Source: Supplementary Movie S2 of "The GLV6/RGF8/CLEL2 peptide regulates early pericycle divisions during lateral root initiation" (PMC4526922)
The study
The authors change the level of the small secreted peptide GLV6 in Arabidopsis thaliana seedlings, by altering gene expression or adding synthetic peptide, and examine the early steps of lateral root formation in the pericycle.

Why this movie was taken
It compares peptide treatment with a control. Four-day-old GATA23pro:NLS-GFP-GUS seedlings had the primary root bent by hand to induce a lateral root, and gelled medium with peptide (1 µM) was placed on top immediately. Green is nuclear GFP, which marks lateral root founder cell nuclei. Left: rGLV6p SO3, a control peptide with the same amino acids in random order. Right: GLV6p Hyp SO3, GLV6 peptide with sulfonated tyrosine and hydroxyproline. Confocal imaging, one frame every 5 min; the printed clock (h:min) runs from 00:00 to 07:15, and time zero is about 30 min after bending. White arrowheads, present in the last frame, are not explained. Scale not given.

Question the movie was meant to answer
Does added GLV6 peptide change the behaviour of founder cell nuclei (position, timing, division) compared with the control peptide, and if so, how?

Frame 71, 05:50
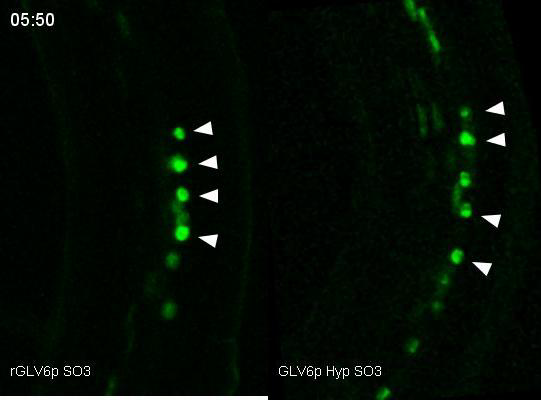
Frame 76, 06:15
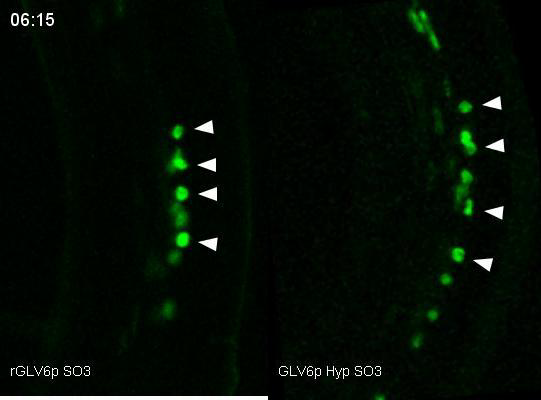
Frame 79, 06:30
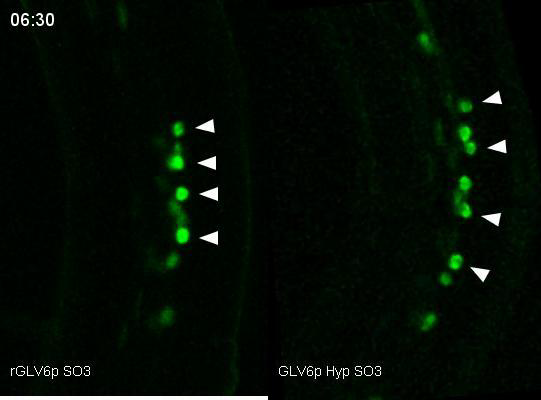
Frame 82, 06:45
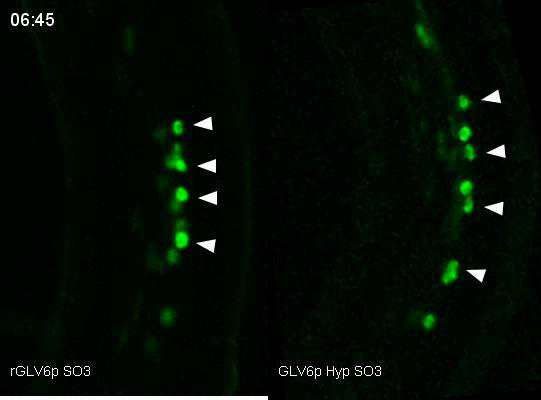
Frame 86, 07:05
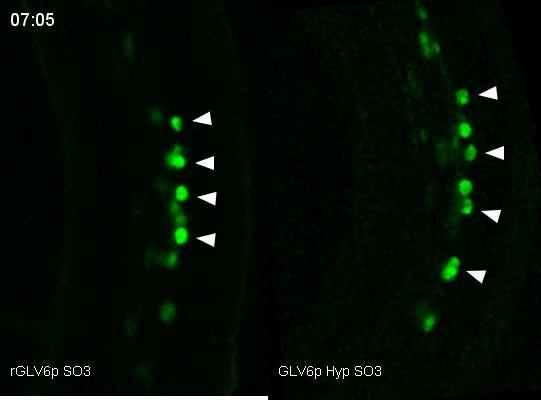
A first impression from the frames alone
After division, non-sister daughters gather at two consecutive junctions, so one cell sends a daughter toward each end. Frames: by 06:30 the facing daughters of the two lowest divided cells merge in view, and by 06:45 the lower marked daughter merges with the next cell's upper daughter. The order in which nuclei dispersed and re-formed makes both contacts non-sister pairs. The cell between therefore has one daughter at each of two adjacent junctions. The corresponding control gap closes and reopens without lasting merger. Knowledge: the usual pattern brings founder nuclei to one shared wall before an asymmetric division. Inference: the attraction may survive mitosis, and with GLV6 each junction may act as a separate focus, giving this middle cell a bidirectional, more symmetric arrangement. This is a possible form of the peptide phenotype that pre-division distance misses.

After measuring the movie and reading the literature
Merging nuclei are probably in side-by-side cell files
In one GLV6-treated root, nuclei from different mother cells do overlap in the image after division, but for one of the two pairs earlier frames indicate cells lying side by side, so the merging is probably different cell files seen on top of each other plus the drifting apart of sister nuclei that also occurs without GLV6.

The tests that would decide this, a wall marker, z-resolved images and more roots, are not available. What follows is one root per treatment.

A lateral root starts when nuclei of neighbouring pericycle founder cells approach their shared wall and the cells divide unequally. The first reader saw daughters of different mothers merge at two successive places in the GLV6 root, and proposed that attraction to walls survives mitosis, making the middle cell bidirectional.

The merging nuclei are non-sisters in 2 of 2 pairs. The three lowest cells (C, D, E) lose and regain their nuclei at separate times, which fixes the families. D's lower and E's upper daughters close from 50 to 16 px by frame 78 and then form one blob; C's lower and D's upper daughters are 13 px apart by frame 84. D's two daughters move in opposite directions, so this is not a slide of the root.

The meeting places are not shown to be junctions, and for 1 of the 2 pairs the movie speaks against it. C's nucleus lay at y 328-344 in frame 32, well below where D's upper daughter later settles (about 280): a lengthwise overlap of about 38 µm. A dim nucleus, most simply D, is above C in frames 18-33 and below it from 37; nuclei separated by an end wall cannot change order. The inference is that C and D lie in neighbouring files, which the paper says founder cells do, and merge by projection. Drift along the root is weakly constrained, although E's nucleus is within 3 px at frames 32 and 56. For D/E the overlap is only about 12 µm and a shared wall remains possible.

Sister separation is ordinary: it increases in 10 of 10 measured pairs, 4 GLV6, 3 control and 3 untreated. Non-sister gaps narrow in 2 of 2 untreated cases. Against my reading, 2 of 4 GLV6 gaps merge lastingly and 0 of 2 control and 0 of 2 untreated gaps do. With unresolved files and single roots, that difference cannot be assigned to GLV6, nor excluded.

The paper measures nuclei only until the first division and marks only the A and C daughters of this root in Fig. 6K. It already reports more symmetric divisions with GLV6. I found no report of post-mitotic non-sister pairing. The best reading is overlap of neighbouring files plus normal sister separation; cause and mechanism of the separation are untested.

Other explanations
1. First reader: GLV6-dependent attraction of non-sisters to two successive shared walls. For: non-sisters in 2 of 2 pairs; blobs persist to the last frame; 0 of 2 control gaps merge. Against: C/D overlap and probable order swap; sister separation without GLV6; one root. About 5%.

2. Sister nuclei move toward the old ends of their cells in any root, so non-sisters meet where neighbours really are end to end. For: 10 of 10 pairs separate. Against: does not fit C/D; control gaps do not narrow lastingly. About 45% for D/E; as the source of movement it is part of the best explanation.

3. Drift. D's daughters move in opposite directions, which a slide cannot give; outline shifts are small but weakly constrained along the root. Rejected for the approach itself; a residual risk for the overlap measure.

4. Merged nuclei are sisters. Ruled out by order of dispersal and re-formation, 2 of 2.

5. Less asymmetric division under GLV6 gives different daughter spacing (the paper's asymmetry result, extended). Untested; spacings overlap between treatments here.

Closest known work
Nearest: PMC4526922 (source; passages opened). Same roots; pre-division migration, its delay and larger distance with GLV6, more symmetric divisions, several contiguous founder files. Left as new: only the unreported separation of sisters after division, seen in three roots, with no claim of a GLV6 effect.
PMC8227676 (passages opened): review; nuclei of neighbouring founder cells move to the common wall before asymmetric division. Nothing post-mitotic on non-sister pairing in passages read.
PMC3321683 (passages opened): IAA14/ARF7/ARF19 module needed for nuclear migration; nothing post-mitotic in passages read.
PMC7296145 (passages opened): pericycle division planes in katanin1; not nuclear pairing.
Searches on post-mitotic nuclear positioning gave no direct match; the search covers open-access titles and abstracts only.

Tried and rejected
Drift: phase correlation gave y shifts under about 6 px. Synthetic shifts of 10/20/40 px were recovered as about 12/16/33 px, but those shifts moved the image border too, so the test is weak for sliding along the root. Cell ends from NLS-GFP released in mitosis: too much neighbour glow to place walls; support only. Counting paired junctions per root: not done, file membership is unresolved. Using the control as a true negative: rejected, because control nuclei also overlap before division and its files are equally unresolved. The last D sister value (58 px, frame 88) was dropped because that peak includes E's daughter.

